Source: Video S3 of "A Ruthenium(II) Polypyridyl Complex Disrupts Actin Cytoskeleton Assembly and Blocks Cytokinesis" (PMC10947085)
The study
The authors test what a dinuclear ruthenium(II) polypyridyl complex, RuRuPhen, does to the actin cytoskeleton, using purified actin and cultured human cancer cells. Earlier work showed that live cells take up the complex and that it can be used to image DNA.

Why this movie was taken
It is one of four time-lapse movies of live A2780-CP70 (CP70) human ovarian cancer cells, two of untreated cells and two of cells given 100 µM RuRuPhen. The file order does not settle which condition this is; treated is more likely, but an untreated control cannot be ruled out. The view is a single panel: a greyscale transmitted-light image with a red overlay. The text does not explain the red; it may be light emitted by the complex, but this is not confirmed. The movie covers 0–20 h in 121 frames, so about 10 min per frame if evenly spaced. No clock or scale bar is printed.

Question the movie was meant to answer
How do CP70 cells look and behave, including when they divide, over 20 h in this condition?

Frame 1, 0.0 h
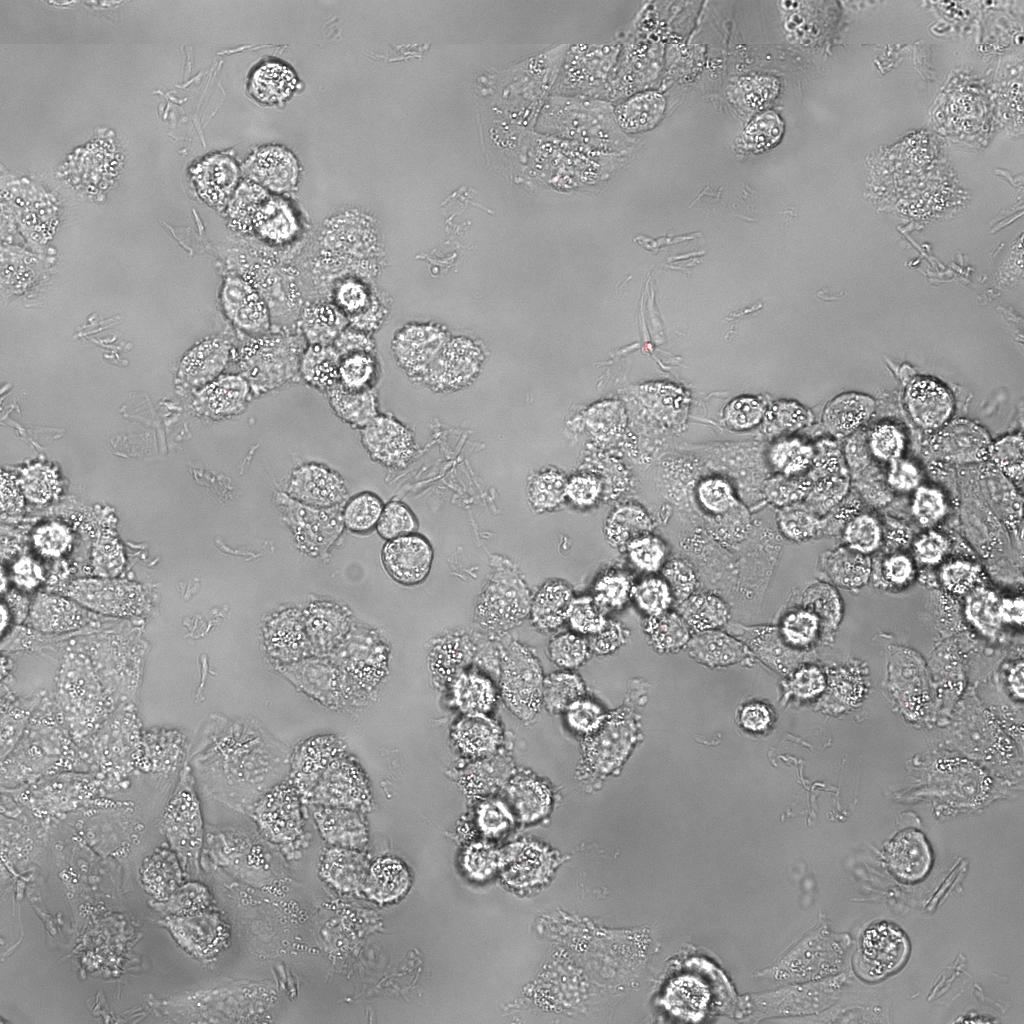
These are A2780-CP70 cells, an ovarian cancer line known for cisplatin resistance, growing attached to a dish. Actin should govern most of what this movie can show. Branched filaments push the cell edge outward, and actin-myosin bundles pull on adhesions to keep the cell flat. At division, a stiffening cortex rounds the cell up, a contractile ring cuts it in two, and the daughters spread again. A compound that disturbs actin filaments could therefore impair spreading, migration or cytokinesis, and that is what the experiment probes.

This image can't serve as the starting state: below a thin upper strip it repeats exactly the picture filed at 7.7 h. It only introduces the cell types. Many cells lie flat in islands, thin and granular, so they are adhered and hold contacts with neighbours. Many others are round and refractile, on or between flat cells, and one image can't say which are mitotic, loosely attached or dying.

Rods and ribbons lie on bare substrate. Similar rods fill the companion movie with strong overlay in dying cells and were not seen on bare substrate sampled in the two movies without it, so they are probably precipitated complex, and this is probably a treated dish.

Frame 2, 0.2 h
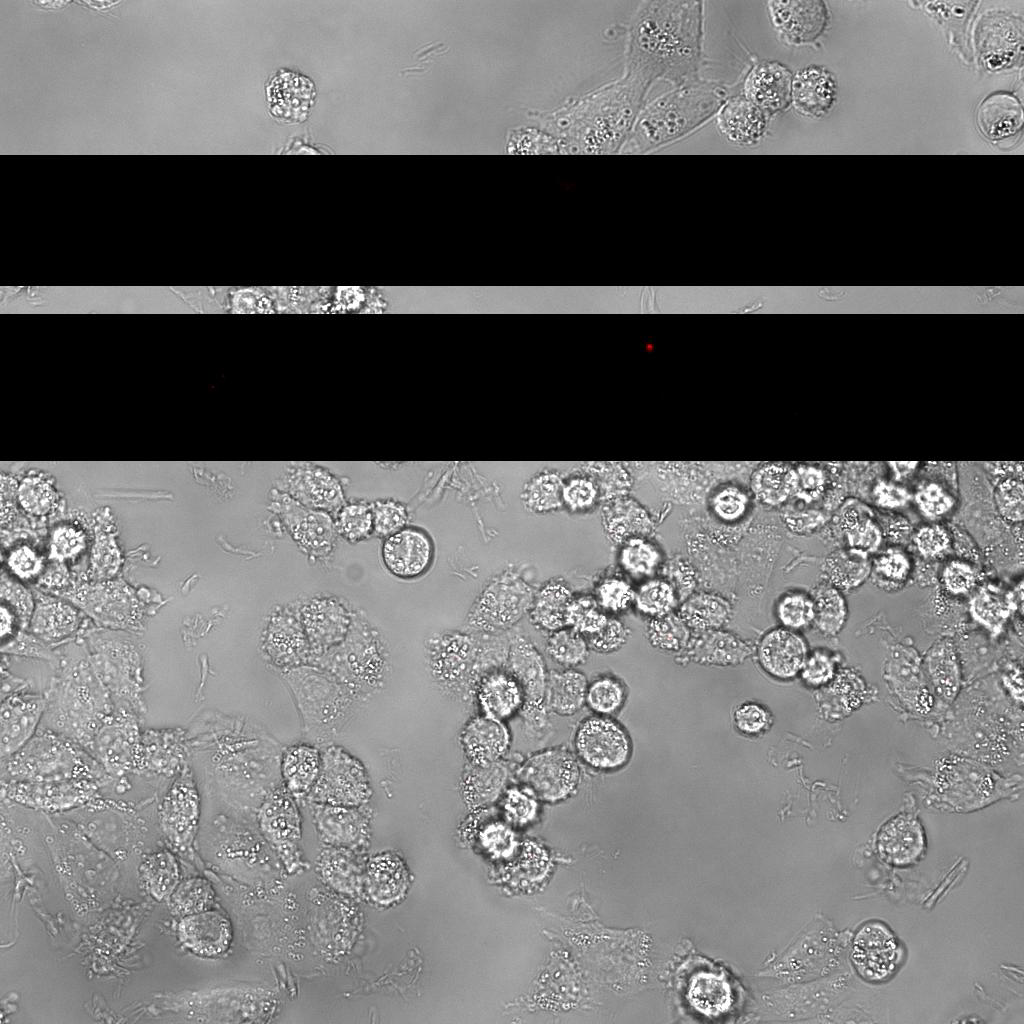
The cells can be read at this time only in the uppermost strip; the rest of the picture is blank or repeats the images filed at 8.0 and 8.2 h. The metaphase plate, the knobbly pair and the newly rounded cells seen in it therefore belong to 8 h and say nothing about the first minutes.

In the genuine strip, the upper island holds well-spread, granular cells with drawn-out edges, so adhesion and protrusion are working near the start. One spindle-shaped cell stretches toward three round, rough-edged cells that touch one another; these could be daughters that have not respread, or poorly attached cells. At the right margin a round cell already carries clear, granule-free lobes, as when membrane lifts off a weak patch of cortex and actin has not yet rebuilt beneath it.

No overlay signal lies over cells in this strip. The speck lower down belongs to the repeated 8 h image, so it gives no information on early uptake.

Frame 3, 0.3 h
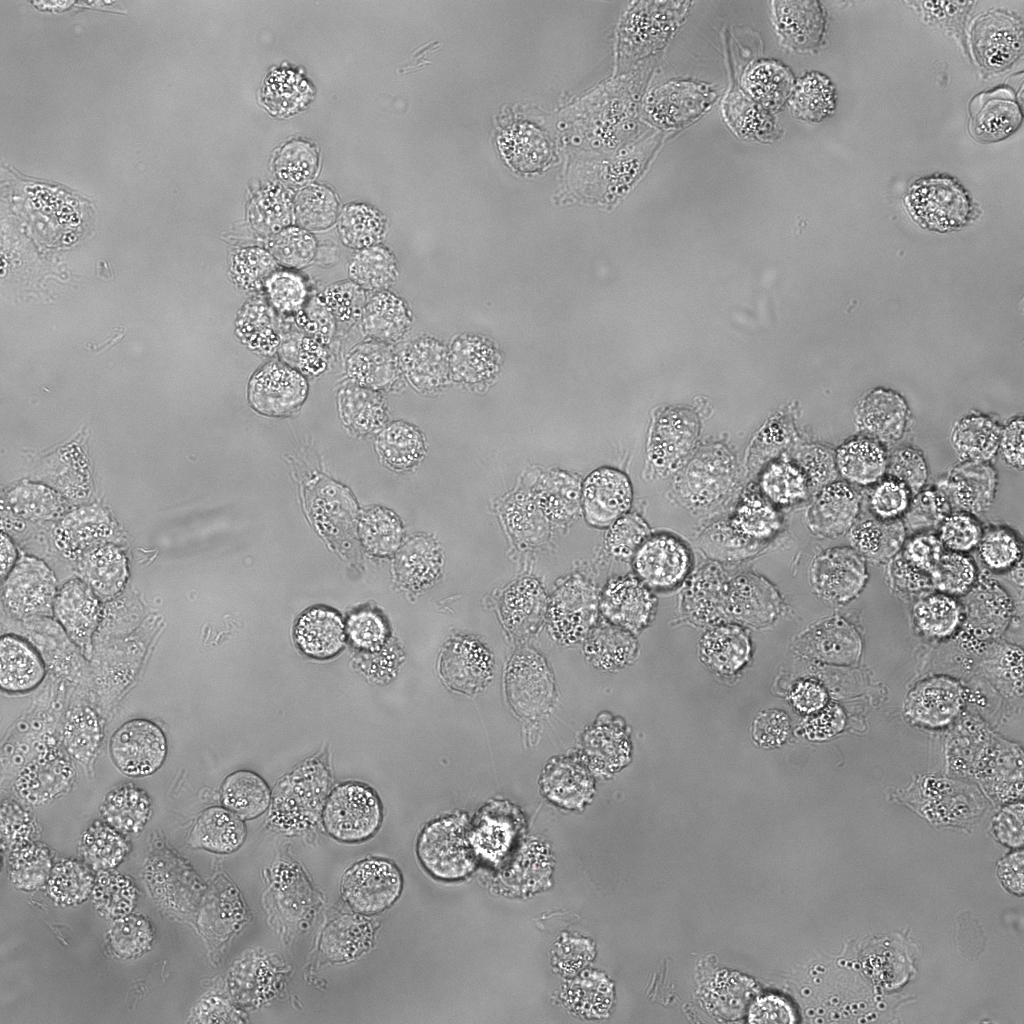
The cells can be compared with the previous moment only along the upper strip, which is the one part genuinely taken then; this is the first complete view of the early culture. In the small upper island, a spread cell has drawn in its tapered edges to an oval, as when adhesions release and actomyosin tension wins. A rounded cell nearby now trails a thin process, probably a retraction fibre or a protrusion. At the right margin, a round cell that already bore clear lobes bulges on other sides too, so the membrane probably detaches from the cortex in one patch after another.

Adhesion is already mixed: granular, rough-edged round cells form clumps and chains, with fewer flat cells. Several larger smooth spheres could be mitotic. Two small, smooth cells pressed together suggest recent sisters, but their division wasn't seen. The isolated cell near the top is round and rough-edged. Few rods lie on the substrate yet. No overlay signal is apparent in cells, so uptake remains unshown.

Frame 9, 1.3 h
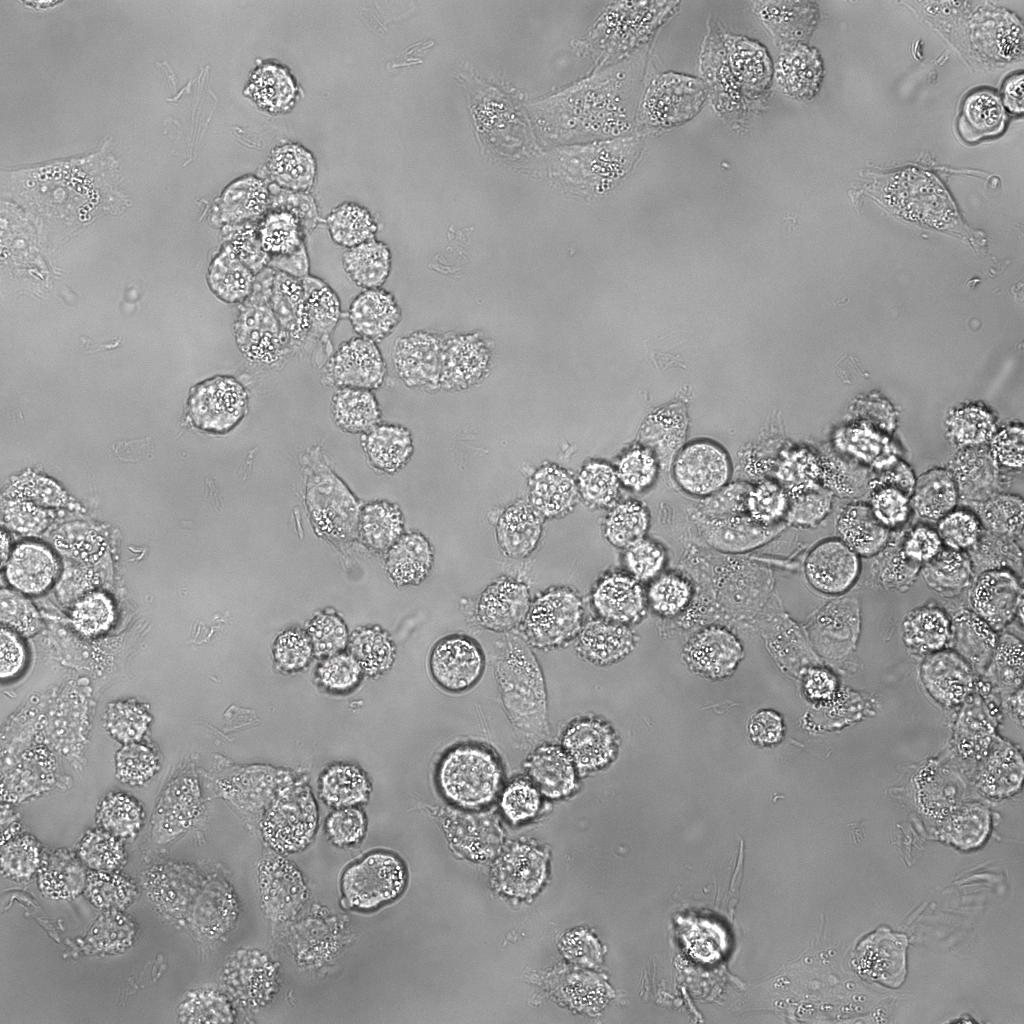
The cells can complete mitosis here, at least to the point of separate-looking daughters. Two smooth spheres in the central chain each become two smaller cells within a single interval, one by 0.5 h and the other by 0.8 h; a sphere in the lower group likewise gives way to a pair. Contractile rings must therefore be ingressing, although final abscission can't be resolved. Another sphere has just elongated, with a bleb at one pole, as in anaphase.

Each new pair turns from smooth to knobbly within a frame or two, which supports the earlier reading of blebbing sisters. The first pair is still round and rough about 50 min later, so many rough spheres may be daughters that have not respread.

Other cells, meanwhile, round into smooth spheres, probably entering mitosis. An isolated oval cell spreads and sends out long processes, and a round cell flattens into the upper island, so protrusion and adhesion still work. No overlay signal appears in cells.

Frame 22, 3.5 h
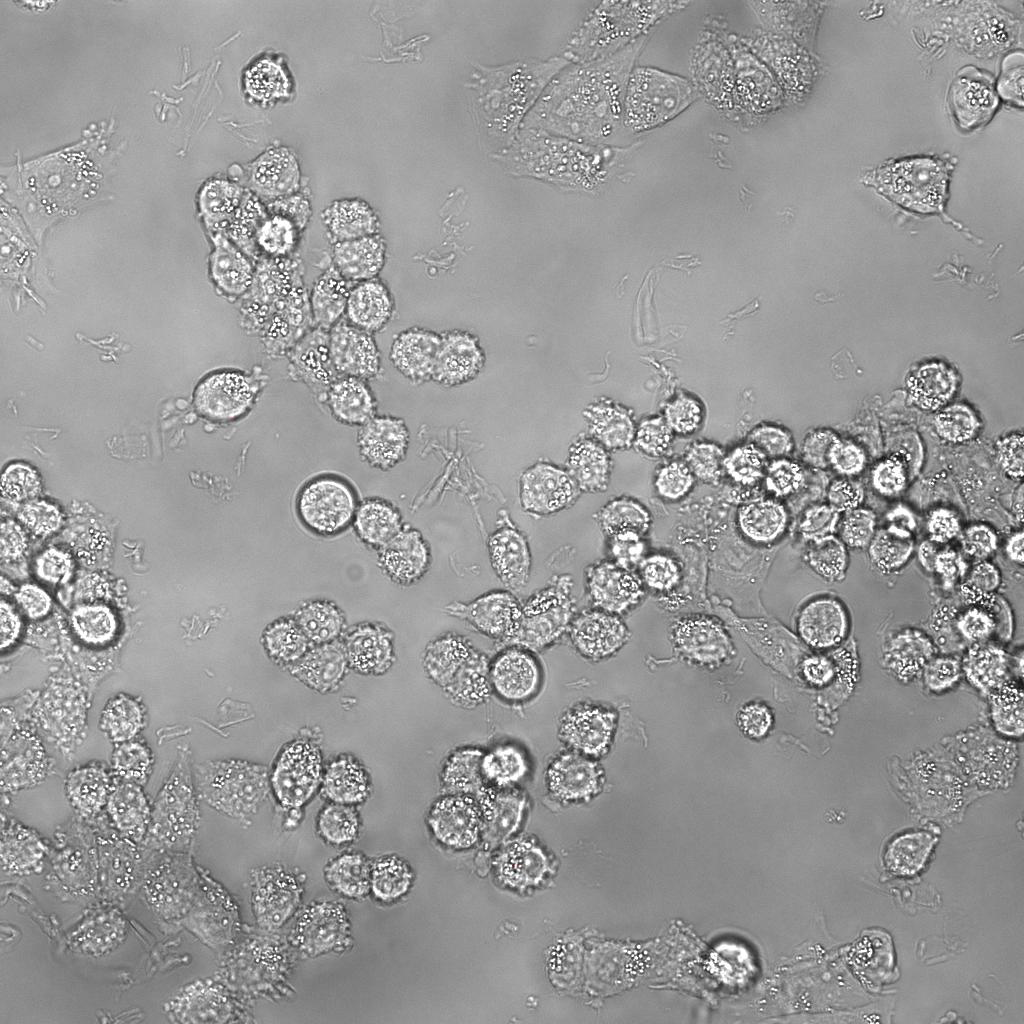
Cells keep dividing, so the actomyosin ring still closes. In the dense central cluster one sphere divides by 1.7 h, and another is caught at 2.3 h as a dumbbell with a deep furrow, followed by two small cells at 2.8 h. The elongated sphere noted earlier also gave two daughters, which supports the anaphase reading.

Respreading is the slower step. That pair is still round, knobbly and joined about 1.8 h later, perhaps because adhesions rebuild slowly, though without a confirmed control this can't be blamed on the complex. It isn't a general block: two round cells at the lower margin flatten into a sheet, and four clustered round cells broaden their contacts.

Three well-spread or elongated cells round into smooth spheres by 3.2–3.5 h, probably entering mitosis as adhesions release and the cortex stiffens.

A rod bundle appears on substrate that was bare at 1.3 h, favouring settled or precipitated material over retraction remnants. Overlay signal still shows no cellular uptake.

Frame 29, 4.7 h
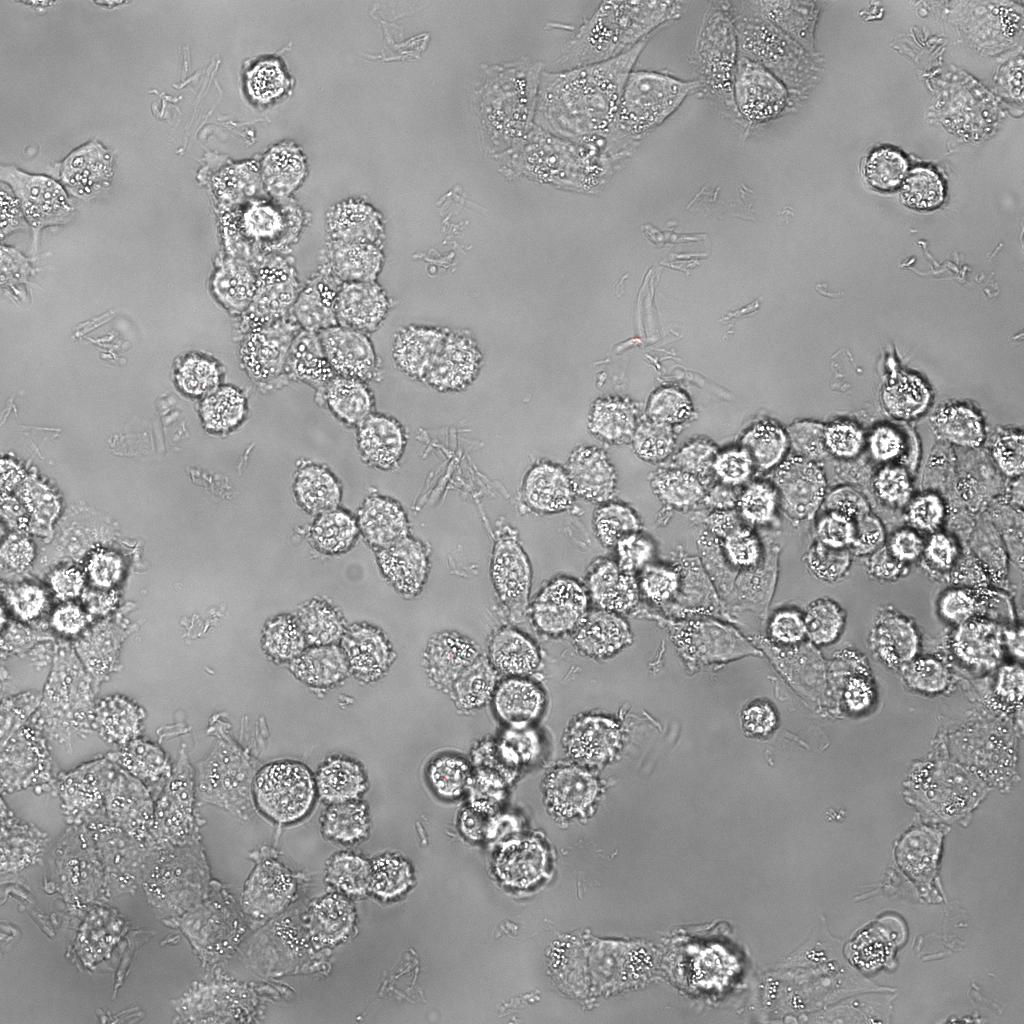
The cells are going through a run of divisions, and the full sequence can now be followed in single cells. The isolated triangular cell near the upper margin, still spread at 3.8 h, is a smooth sphere at 4.0 h and two cells by 4.5 h. The oval cell below the upper island does the same by 4.3 h, and two spheres in the lower group divide one after the other. Adhesion release, cortical stiffening and furrowing therefore run within about 40 min. One sphere stays round throughout without dividing, perhaps held in mitosis.

Respreading varies more than I suggested. Many daughters stay round and knobbly, but the flat cell at the left edge rounds by 4.3 h, elongates, and seems replaced by two already flattened cells at 4.7 h, so its adhesions probably rebuild quickly.

A cell at the lower margin has contracted and carries a large clear blister, suggesting membrane detached from cortex. Overlay signal is strongest on a rod, with only isolated specks over cells, so uptake remains unshown.

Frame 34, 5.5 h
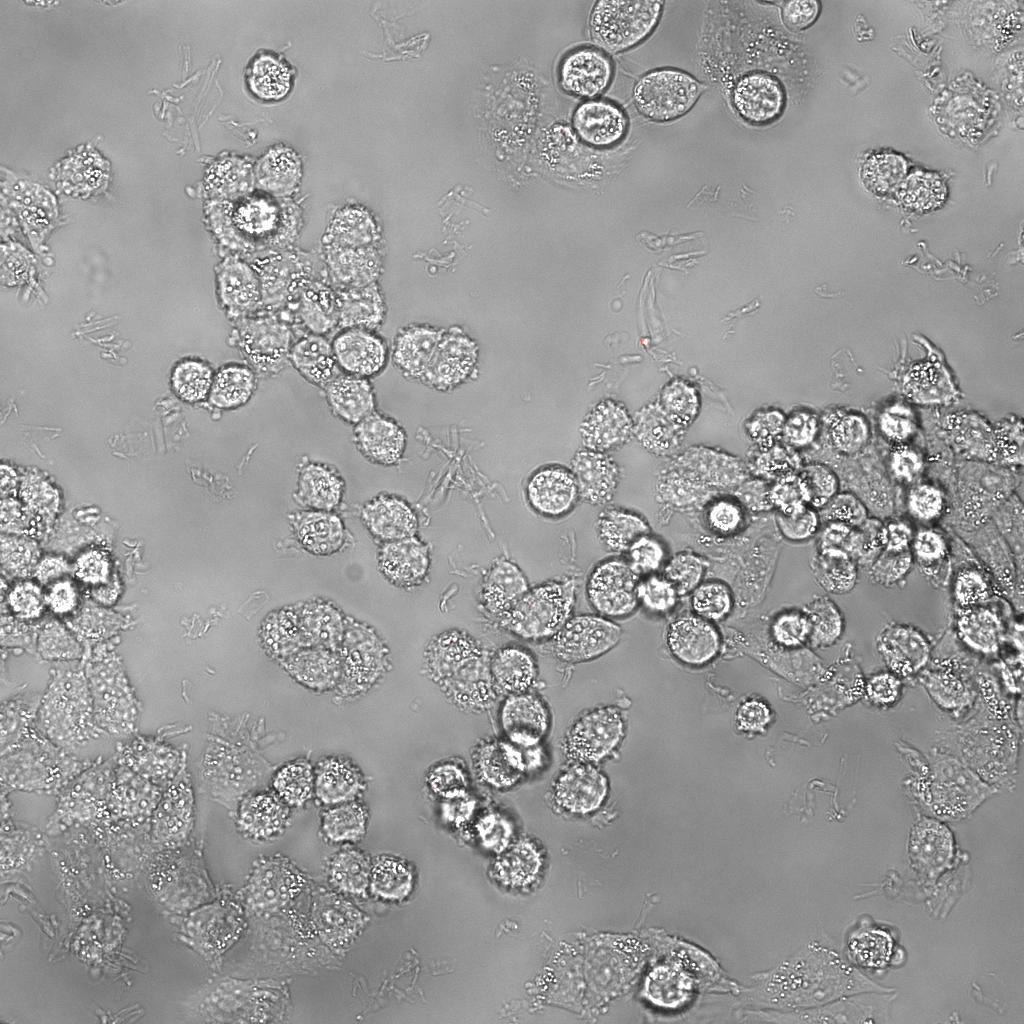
The run of divisions now reaches the flat upper island. One of its cells leaves its neighbours and becomes a large sphere by 5.2 h, then two smooth daughters by 5.5 h; another is spherical by 5.3 h, and two more have drawn in to ovals. In the central cluster two spheres also divide, one of which had been flat at 4.7 h, so rounding and furrowing still work.

The large sphere beside the lower-left sheet, rough until 4.5 h, divides by 5.2 h and its daughters turn knobbly. It is not the cell that seemed held: that one, above the lower group, has now been smooth and round for more than two hours, so a mitotic delay is likely in at least one cell.

A rough round cell left of the central cluster becomes a smooth sphere without spreading first, so some rough cells may enter mitosis while still poorly spread. Four round cells compact into one outline, probably by extending cell-cell contacts. The margin cell keeps throwing out clear lobes in changing places, so its cortex probably breaks and repairs repeatedly. Overlay signal remains mainly beside rods.

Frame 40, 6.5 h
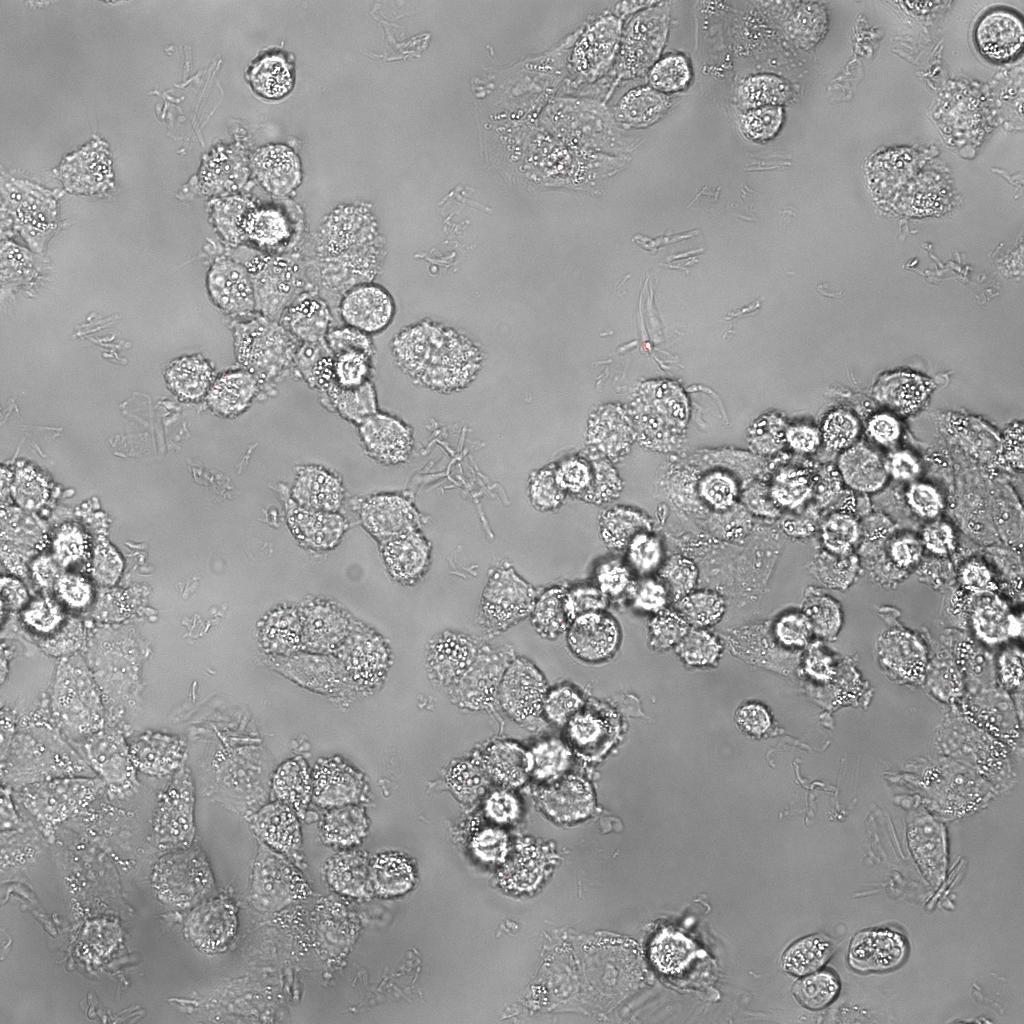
The cells keep dividing at speed, and the delayed sphere above the lower group finally divides: smooth and round since 3.2 h, it shows a probable plate at 6.2 h and is two small cells at 6.3 h. About three hours rounded, against well under one in most cells, suggests a slow spindle or checkpoint rather than a failed ring.

At the lower margin it is the flat cell beside the blebbing one that divides. It rounds, shows a plate across its middle at 6.2 h and is two cells at 6.5 h. The blebbing cell is briefly oval, still with clear lobes and no furrow, so its cortex goes on failing and repairing outside mitosis.

In the central cluster a spread cell becomes a sphere by 5.8 h, elongates at 6.2 h and is replaced by two smaller cells at 6.3 h, while other spheres there divide.

Respreading is uneven even in the flat upper island. The first pair flattens within the hour, but two pairs born at about 5.8 and 6.0 h are still partly round, so flat neighbours alone do not ensure fast adhesion. Overlay signal still shows no clear uptake.

